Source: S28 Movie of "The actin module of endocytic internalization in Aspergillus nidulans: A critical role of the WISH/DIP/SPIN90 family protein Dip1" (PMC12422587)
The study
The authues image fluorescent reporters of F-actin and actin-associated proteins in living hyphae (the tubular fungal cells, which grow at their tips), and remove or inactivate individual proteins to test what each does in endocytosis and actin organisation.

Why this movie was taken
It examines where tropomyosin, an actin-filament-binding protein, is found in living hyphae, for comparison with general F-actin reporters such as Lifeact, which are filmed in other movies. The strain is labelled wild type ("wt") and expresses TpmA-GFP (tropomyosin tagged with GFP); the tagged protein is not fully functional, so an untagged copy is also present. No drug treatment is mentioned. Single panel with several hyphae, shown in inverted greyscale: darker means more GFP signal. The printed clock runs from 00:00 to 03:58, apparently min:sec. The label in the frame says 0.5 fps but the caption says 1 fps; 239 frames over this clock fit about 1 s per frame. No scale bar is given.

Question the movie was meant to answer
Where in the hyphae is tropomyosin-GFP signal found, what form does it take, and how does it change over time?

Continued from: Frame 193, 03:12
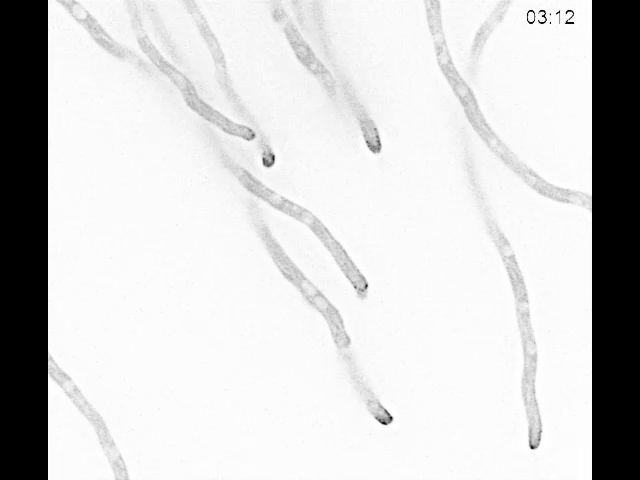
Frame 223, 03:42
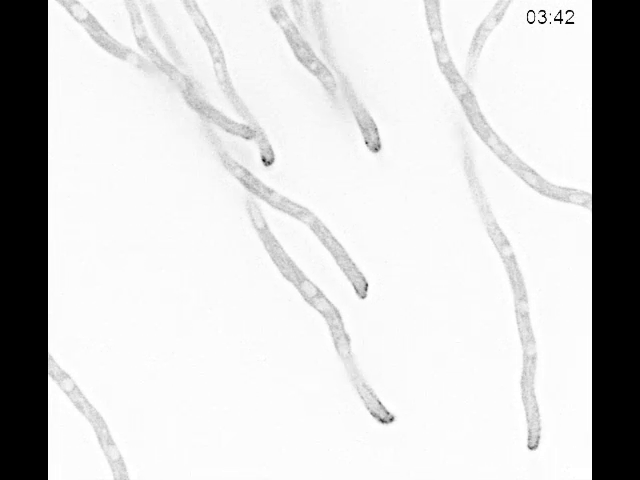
Tropomyosin remains enriched at five tips and becomes weak at the leftmost one, but part of this change comes from a continuing slow focus shift: shafts keep sharpening throughout. In the short neighbouring tip, the TpmA ring opens into a cup of spots around the apex and flanks as the shaft behind it becomes visible, and the tip edge seems to draw back slightly. A walled hypha does not retract like this, so a different optical level is coming into view. The closed ring was therefore probably, at least in part, an oblique section through a tilted tip, so its opening and closing is weaker evidence of filament turnover than I suggested.

Some cortical change probably remains. In the upper tip, a strong flank spot builds from about 03:18, peaks near 03:22 and is gone by 03:28. In the central hypha, TpmA becomes a row of spots along both flanks, and its previously blurred apex gains a rim as it comes into focus. In the lower tip, TpmA spreads into a dark apical rim with beads along the flanks. These discrete spots again favour small cortical assemblies, perhaps endocytic patches, over long cables. The leftmost focus fades by about 03:26 and does not recover, through TpmA loss or defocus. No cable is traceable even in the sharper shafts.

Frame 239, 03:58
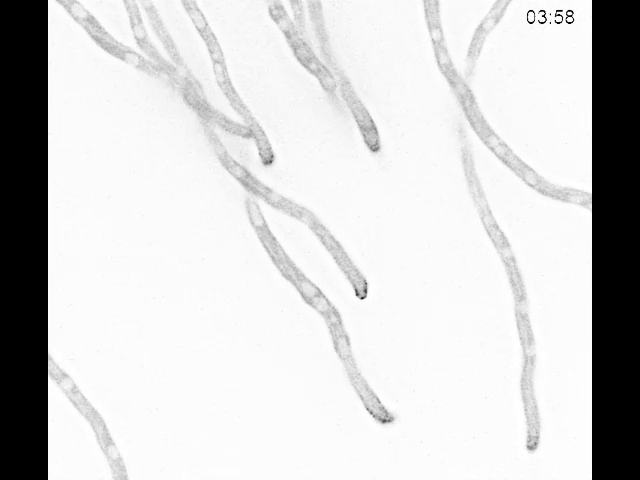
Tropomyosin ends the movie still enriched at five tips, but its bound signal now differs between them. In the short neighbouring tip, the strong apical TpmA spots fade to a thin, weaker rim, and the upper tip loses its distinct spots into a diffuse grey. Filaments may have disassembled or shed TpmA, but shafts behind several tips sharpen meanwhile, so the slow focus shift probably contributes. In the central hypha, TpmA instead strengthens into a dark cup of spots around the apex, so general bleaching cannot explain the pattern; its apex has come into focus, which may account for much of the gain. The lower tip keeps weaker beads along its flanks, and a small spot on the leftmost tip's flank from about 03:44 soon fades.

Overall, TpmA forms changing spots at the tip cortex, intermittent apical foci and a diffuse shaft pool. The spots fit endocytic patches or short cable ends; deciding requires a patch marker. The lack of traceable cables does not exclude them: in Aspergillus, GFP-TpmA cables are usually 2 to 5 µm long and grow about 0.6 µm per second (PMC4860496), so images two seconds apart in a thin focal plane could easily miss them.

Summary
In filamentous fungi generally, formins build apical actin cables for vesicle delivery, while Arp2/3-built patches in a collar behind the apex drive endocytosis. Here tropomyosin (TpmA) stays polarised to the tips, above a diffuse shaft pool that outlines pale, probably organelle-filled compartments. All six tips are enriched at 00:00, and the cortical spots, rings and flank signal within them keep rearranging over seconds. Apical foci, probably Spitzenkörper actin, last longer but are intermittent: the leftmost one shrinks after 00:30, disperses by about 01:30, returns briefly near 02:00 and is lost by about 03:26. The central tip loses its apical signal by 00:32, but ends with a cup of strong cortical spots.

Net advance ranges from under half a hyphal width to about one and a half, in the far lower tip. Filaments are probably gaining and losing TpmA as they turn over. A slow focus shift runs through the movie: shafts are least sharp around 01:50 to 02:00, then sharpen to the end, so it contributes to ring openings and late changes. All signal is also brighter from 01:10 to 01:18, a step in exposure, display or compression, so I give little weight to darkness changes there.

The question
The movie answers this partly. Location is clear: TpmA is enriched at the apex and nearby cortex, with a diffuse pool along the shafts (00:00, 01:50). Its form is mostly discrete spots, sometimes seen as rings, with intermittent apical foci and brief streaks such as the one at 00:44 to 00:50. Images are two seconds apart; tracked spots last a median of about 4 seconds, one in ten 14 seconds or more, and one central flank site persists from 02:46 to about 03:16. Crowding shortens these values, but Lifeact patches in this study's wild-type movie, sampled the same way, give similar ones. Fast turnover therefore fits patches without excluding short cable ends. Earlier work saw GFP-TpmA on cables and the Spitzenkörper but not patches (PMC4860496), so a patch marker is needed. No long cable was traceable, yet this study's dip1Δ movie shows TpmA-GFP on cables, so the tag can report them; fast, short cables may be missed at this rate.

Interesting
1. Strong TpmA spots stay within about two hyphal widths of the tip, whereas Lifeact patches in the wild-type control also dot the shaft for many widths. TpmA may join only apical filaments, or be too weak to see on distant patches. Confidence is moderate for the difference, since exposure and strain differ; filming both markers in one hypha would test it.

2. The leftmost tip slows early and loses its TpmA focus, and at 03:58 its end abuts or crosses the neighbouring shaft. Contact might disturb its polarity, or the tip may have left the focal plane. Confidence is low; z-stacks of touching and isolated tips, with a Spitzenkörper marker, would test it.

3. Most tips advance more before about 01:50 than afterwards. Imaging light may slow them, or they may grow out of the focal plane: the short tip even seems to retreat late, which a walled hypha should not do. Confidence is low for true slowing; lower light doses and tips tracked in depth would test it.

